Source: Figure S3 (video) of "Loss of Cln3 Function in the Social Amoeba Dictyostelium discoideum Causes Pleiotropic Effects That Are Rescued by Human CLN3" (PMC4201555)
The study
CLN3 is the gene mutated in juvenile neuronal ceroid lipofuscinosis (Batten disease), and the primary function of its protein is not known. The authors make Dictyostelium lines that lack Cln3 or express it fused to GFP, and study them during growth and development.

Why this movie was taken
It is part of the basic description of where the tagged protein is found in living cells. AX3 (parental strain) amoebae express Dictyostelium Cln3 with GFP at its N-terminus (green). They were grown overnight in low-fluorescence HL5 medium, washed twice and resuspended in double-distilled water, a hypo-osmotic condition. Green is the only marker visible. It is a single panel of many cells; live cells in this study were viewed on a Nikon Eclipse TE2000-U microscope. No frame interval, total duration or scale bar is given. The file is 352 by 576 pixels, so cell shapes may be stretched vertically (not certain).

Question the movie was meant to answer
Where is the GFP-Cln3 signal in living cells kept in water, and does its distribution change over time?

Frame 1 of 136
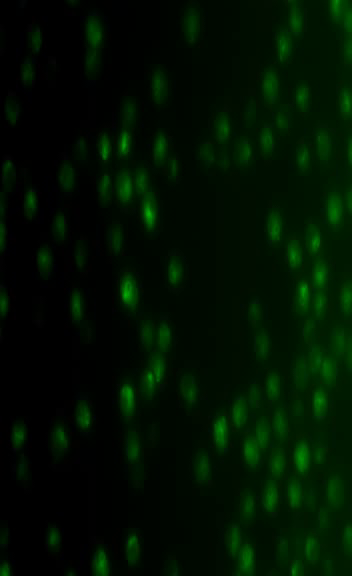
These are single Dictyostelium amoebae making GFP-Cln3, a tagged multi-pass membrane protein, so the signal should report the membranes that carry Cln3. Water is a severe test for a wall-less cell: it enters continuously by osmosis. In Dictyostelium generally, the contractile vacuole system, a network of tubules and bladders, gathers this water, swells, and empties through a transient opening at the plasma membrane. Earlier localisation work places Cln3 mainly on this system and partly on endocytic compartments. The movie therefore asks whether the protein stays on a fixed compartment or is rearranged as vacuoles fill and discharge.

At the start, the amoebae are scattered as individuals or small clusters, with no aggregation streams. GFP-Cln3 is inside the cells and uneven: many have a brighter, often off-centre patch over a weaker diffuse glow, consistent with concentration on internal membranes, though blur from out-of-focus membranes could add to the glow. A few show bright strips beside a darker gap, possibly a vacuole lumen, but no clear ring or plasma-membrane outline is resolved. Brightness differs greatly between cells, probably through unequal expression as well as focus. The shared elongation may be image stretching, so it cannot be read as polarity. One frame cannot show whether any vacuole is cycling.

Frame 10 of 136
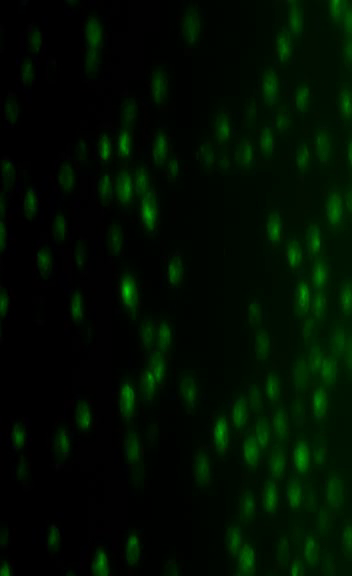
The amoebae stay in place while GFP-Cln3 shifts slightly inside some of them, so internal membranes are probably moving or changing shape without the cells migrating. The clearest case is the brightest isolated cell near the centre: its signal starts as a broad patch with a fainter gap and is drawn into a more compact bright spot by frame 10, with a weak extension toward one end. A vacuole collapsing and its membrane folding together could do this, but so could an organelle rotating or moving through focus. No lumen is seen to fill and empty, and one could have been missed: the file holds each image for several frames, so only three distinct views (frames 1, 2 and 10) cover this interval.

In the touching pair below it, both cells keep a bright strip or spot beside the dark gap, which may simply be the boundary between the two cells rather than a vacuole lumen. Most other cells keep their uneven internal signal, with no plasma-membrane outline appearing. Over this interval, then, Cln3 is not visibly redistributed to the cell surface. The field dims mainly because the diffuse haze around the crowded cells fades, while the cells lose little, so this is not loss of Cln3 from its membranes.

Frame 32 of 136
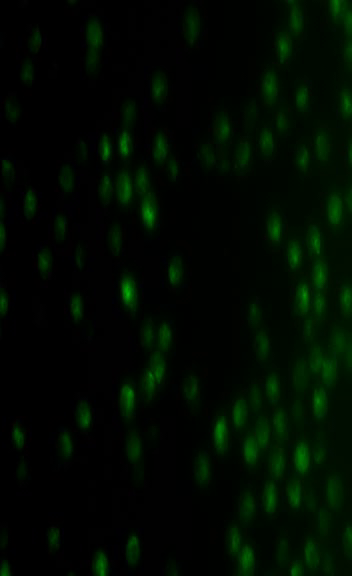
GFP-Cln3 stays on internal membranes and is rearranged cell by cell while a few amoebae slowly shift or change shape, so this is local remodelling rather than a population-wide response to water. The bright cell at the edge of the crowded group draws its broad patch into a compact central spot by frame 17, then spreads it again by frame 25. The cell's total signal hardly changes, so the labelled membrane gathers and reopens rather than being lost; a vacuole emptying and refilling would do this, but so would an organelle turning or crossing the focal plane.

The cell just right of the touching pair exchanges its broad glow and off-centre spot for a more compact outline with a dimmer interior by frame 32. That interior could be a swollen vacuole bordered by Cln3-bearing membrane, but a nucleus excluding the protein, or the cell settling into focus, would look similar. A cell at lower left narrows and shifts slightly, probably through weak crawling or retraction of its edge.

The brightest isolated cell keeps its compact spot and its faint extension, so its earlier condensation is not followed by refilling here. In the touching pair, the strips stay beside the same dark gap, which favours a cell–cell boundary over a discharging vacuole. No surface outline appears.

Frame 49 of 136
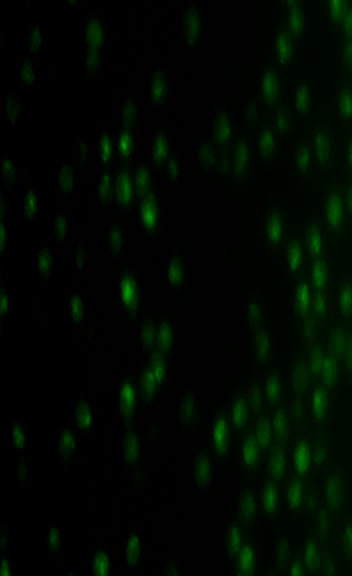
A few amoebae are crawling or changing shape while GFP-Cln3 stays on internal membranes, which are rearranged cell by cell. The cell to the right of the touching pair loses its bordered, dimmer interior by frame 41, and by frame 49 it is narrower, fainter and displaced by about half its own length. A discharging vacuole could erase such a lumen, but the accompanying movement and dimming make crawling, with a change of shape or focus, at least as likely. In the loose group above the central gap, the rightmost cell also elongates and shifts slightly away from its neighbour, so it too is probably crawling.

In the touching pair, the upper cell's strip near the contact becomes a small loop around a slightly dimmer centre by frame 49. This may be a small vacuole bearing Cln3, either filling or turning into view, although the dip is shallow on one side; the gap between the cells persists. The lower cell's bright spot at the contact softens over the same views.

In a cell to the lower left of the pair, the signal gathers at one edge, probably as organelles shift. Most other cells barely change, with no synchronous cycle or surface outline, so any vacuole activity is local and unresolved.

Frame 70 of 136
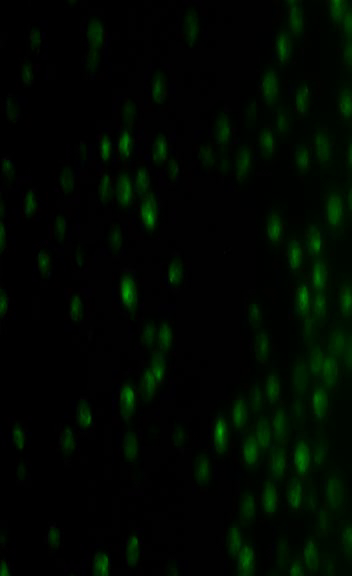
GFP-Cln3 membranes condense in several individual cells, and the upper cell of the touching pair now gives a good candidate for a vacuole emptying. Its small loop loses the dim centre by about frame 55, becomes a compact bright spot by frame 62, and is still compact at frame 70, while the cell hardly moves. The spot is brighter although the cell's total signal falls only slightly, so membrane has gathered rather than vanished. In Dictyostelium generally, the vacuole discharges by a brief kiss-and-run fusion and its tubules then refill (PMC9344532), so condensation without loss is what emptying should give. Rotation or a focus change remains possible, and no refilling is seen.

By frame 62 the bright cell at the edge of the crowded group again draws its broad patch into a narrow central streak, its second such condensation, without an obvious lumen beforehand. The isolated cell within the central gap gathers signal into a spot at one edge by frame 70. In contrast, the lower cell of the pair loses its bright spot at the contact over these views. The changes therefore differ between neighbours, and a focus drift shared by the whole field would not produce them.

The faint cell right of the pair moves farther, mostly by frame 55, then fades and looks smaller; this strengthens crawling or leaving focus over discharge as the explanation for its earlier change. Cln3 forms no surface outline.

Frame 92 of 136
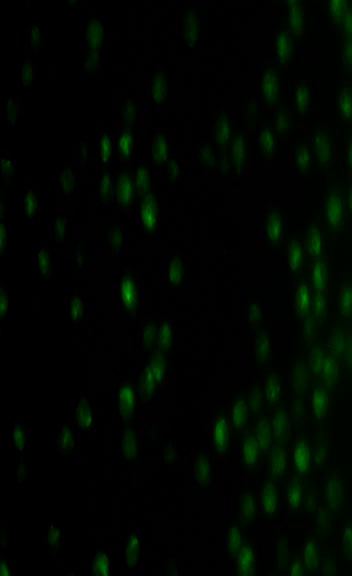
The amoebae remain mostly stationary while the GFP-Cln3 membranes that had condensed spread out again, and one cell shows clear crawling. The streak in the bright cell at the edge of the crowded group begins to widen by frame 77 and is a broad patch by frame 92. It has now condensed and reopened twice, as expected if vacuole membrane folds and refills, although an organelle rotating or moving through focus could also do this.

In the touching pair, the upper cell's compact spot broadens by frame 77 and is diffuse by frame 85, without a clear lumen. The lower cell does the opposite: its bright spot at the contact, lost earlier, returns by frame 77 and is still there at frame 92. The isolated cell within the central gap has its tightest edge spot at frame 77 and loses it by frame 85. Adjacent cells thus change independently, and none shows a resolved cycle of filling and emptying.

In the loose group above the central gap, the rightmost cell now reverses and shifts back toward its neighbours from about frame 77, narrowing and drawing out a tapered end opposite its movement. That end is probably a retracting rear, so this change reflects motility rather than a vacuole cycle. The faint cell that left the touching pair's side also moves on, still dimming. Cln3 forms no surface outline.

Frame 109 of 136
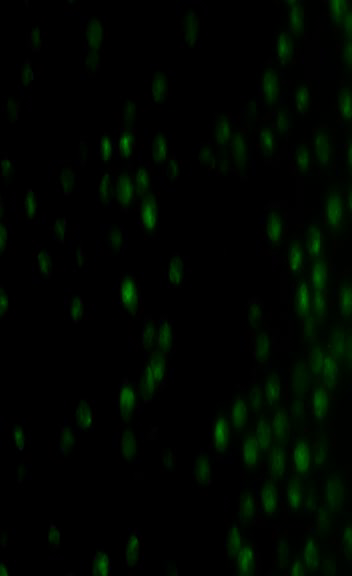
The amoebae hardly move, and GFP-Cln3 membranes spread out in several cells. The brightest isolated cell changes most: its compact bright spot is still present at frame 100, but by frame 107 the signal is a broad, uneven patch with a lower peak, while the cell's total signal falls only slightly. The labelled membrane has therefore been redistributed, as a refilling vacuole pushing its membrane apart would do; an organelle turning or leaving focus would look similar, and no lumen is resolved.

In the isolated cell within the central gap, a fairly even glow gives way by frame 101 to a dim cleft between two brighter lobes at one end, and the cleft is still there at frame 109. A vacuole filling between Cln3-bearing membranes could produce this, but so could a nucleus or another unlabelled organelle shifting into view; no closed ring forms and nothing is seen to empty.

In the touching pair, the lower cell's spot lengthens into a strip along the contact by frame 100, and the upper cell's signal stays broad without re-forming its loop. The crawling cell of the loose group has largely stopped, and its tapered end is fading. Cln3 forms no surface outline. Only two new views cover this interval, so a fast fill-and-empty cycle would not be seen.

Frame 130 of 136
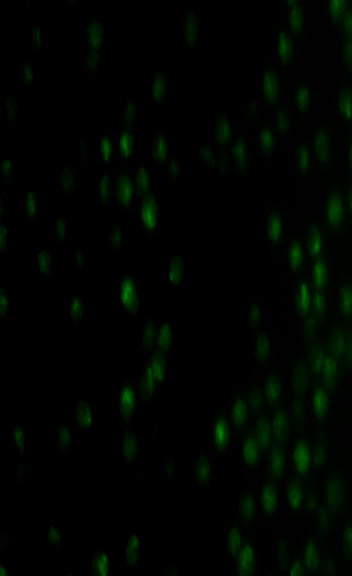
GFP-Cln3 membranes keep making small rearrangements inside nearly stationary amoebae. In the brightest isolated cell, the already broad patch becomes a faint loop around a slightly dimmer centre by frame 115, which opens into an uneven arc by frames 122 to 130. A vacuole bordered by Cln3-bearing membrane could give this, but the dip is shallow and its rim incomplete, so an organelle such as the nucleus turning within the signal is equally possible.

The bright cell at the edge of the crowded group draws its patch into a narrow central streak by frame 122, for the third time in the movie. Repetition in one cell, with spreading in between, is what a fill-and-empty cycle would leave, yet repeated rotation or focus shifts cannot be excluded.

In the isolated cell within the central gap, the two lobes beside the dim cleft even out by frame 115. A bright spot stands out at one cell edge at frame 130, close to where the same cell had one at frames 70 to 77. Vacuole membrane folded at a recurring docking site is one reading. Neighbouring cells do not condense or spread together, which argues against a shared response to water or a shared focus change. One dim cell at lower left moves slightly, probably by weak crawling. No cell shows a continuous surface outline, and no complete fill-and-empty cycle is resolved.

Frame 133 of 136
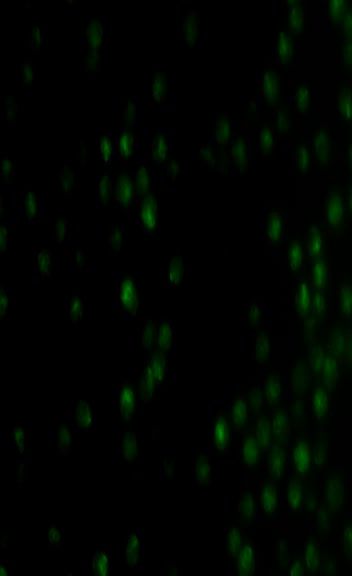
GFP-Cln3 can be seen here only in the same state as at frame 130: the file repeats that image, so these frames add no new observation of the amoebae. The bright cell at the edge of the crowded group has its narrow central streak, the isolated cell within the gap has its small spot at one edge, and the brightest isolated cell has its broad, uneven arc. The slight softening of texture in some cells comes from the recording and is not membrane remodelling, and the lack of movement says nothing about how stable the membranes are.

Nor does it show that the contractile vacuoles are inactive. In water, Dictyostelium amoebae must keep expelling what enters by osmosis, and in other parental cells in water, vacuoles marked with GFP-dajumin lasted about 34 s on average (PMC7262877). If the views in this movie are spaced more widely than that, whole cycles could pass between them, and small bladders could also be lost in the out-of-focus glow. No continuous Cln3 outline marks the cell surface in this last view. Spots at a cell edge, as in the gap cell, could be vacuole membrane lying just under the surface or patches within it; this movie cannot separate the two.

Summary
In water, Dictyostelium amoebae gain water by osmosis; from other work, the contractile vacuole system collects and expels it, and Cln3 lies on that system and on endocytic compartments (PMC5122030). Here GFP-Cln3 stays inside the cells as patches over a diffuse glow. The field dims gradually, probably by bleaching, and mostly through loss of haze around the crowded cells. The file contains only about 19 distinct views, each held for seven or eight frames, so fast events fall between them. Rearrangements are small and unsynchronised. The bright cell at the edge of the crowded group condenses its patch three times (frames 17, 62 to 70 and 122 to 130) and spreads it in between. In the brightest isolated cell, a broad patch condenses by frame 10, then broadens again by frame 107 into a faint loop and then an arc. In the touching pair, the upper cell forms a small loop by frame 49, a compact spot at frames 62 to 70, and a diffuse patch by frame 85; the lower cell's spot fades by frame 62 and returns at frame 77. Most cells stay within half a cell width of where they began. The cell right of the pair moves about two of its own lengths away, fastest between frames 40 and 55, fading as it goes. One cell in the loose group shifts away from its neighbour from about frame 32 and back between frames 77 and 92. Frames 130 to 136 repeat one view.

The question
The movie answers this partly. GFP-Cln3 is intracellular and uneven, as expected for internal membranes, and its overall distribution does not change: frames 1, 32, 70, 109 and 130 show the same pattern, without a visible plasma-membrane outline. Within single cells the signal does shift, most suggestively in the bright cell at the edge of the crowded group, which condenses and reopens repeatedly while its total signal falls only slowly, and in the upper cell of the touching pair (frames 49 to 70). The movie cannot show that the compartment is the contractile vacuole, because it has no second marker, sharp rings are not resolved, and no complete fill-and-empty cycle is seen. Weak or brief surface signal could be lost in the out-of-focus glow. Labelled vacuoles in other parental cells in water lasted about 34 s (PMC7262877); without the interval between views, it is unknown whether this movie could follow one, and no rate can be given.

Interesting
First, neighbouring cells differ greatly in GFP-Cln3 brightness, and the ranking largely persists to the end. Unequal expression, perhaps from differing plasmid copy number, is likely, though focus contributes; I am moderately sure. Confocal stacks with a co-expressed reference fluorophore would test it, and would show whether high expression alters localisation.

Second, a few cells crawl while most neighbours remain in place. Water may suppress motility in most cells, or these cells may simply be resting; I am unsure, as there is no control. Tracking the same cells in buffer and then water, with a timed interval, would tell.

Third, the labelled membranes condense and spread independently in each cell, sometimes at the same site again: the isolated cell in the central gap has a spot near the same edge at frames 70 to 77 and at frame 130. This could mean that each vacuole cycles on its own clock and docks at a preferred place, but organelle rotation or local focus shifts are equally possible; confidence is low. Fast confocal imaging with a contractile vacuole marker such as dajumin, comparing wild-type and cln3-deficient cells, would test for cycling and whether Cln3 affects it.

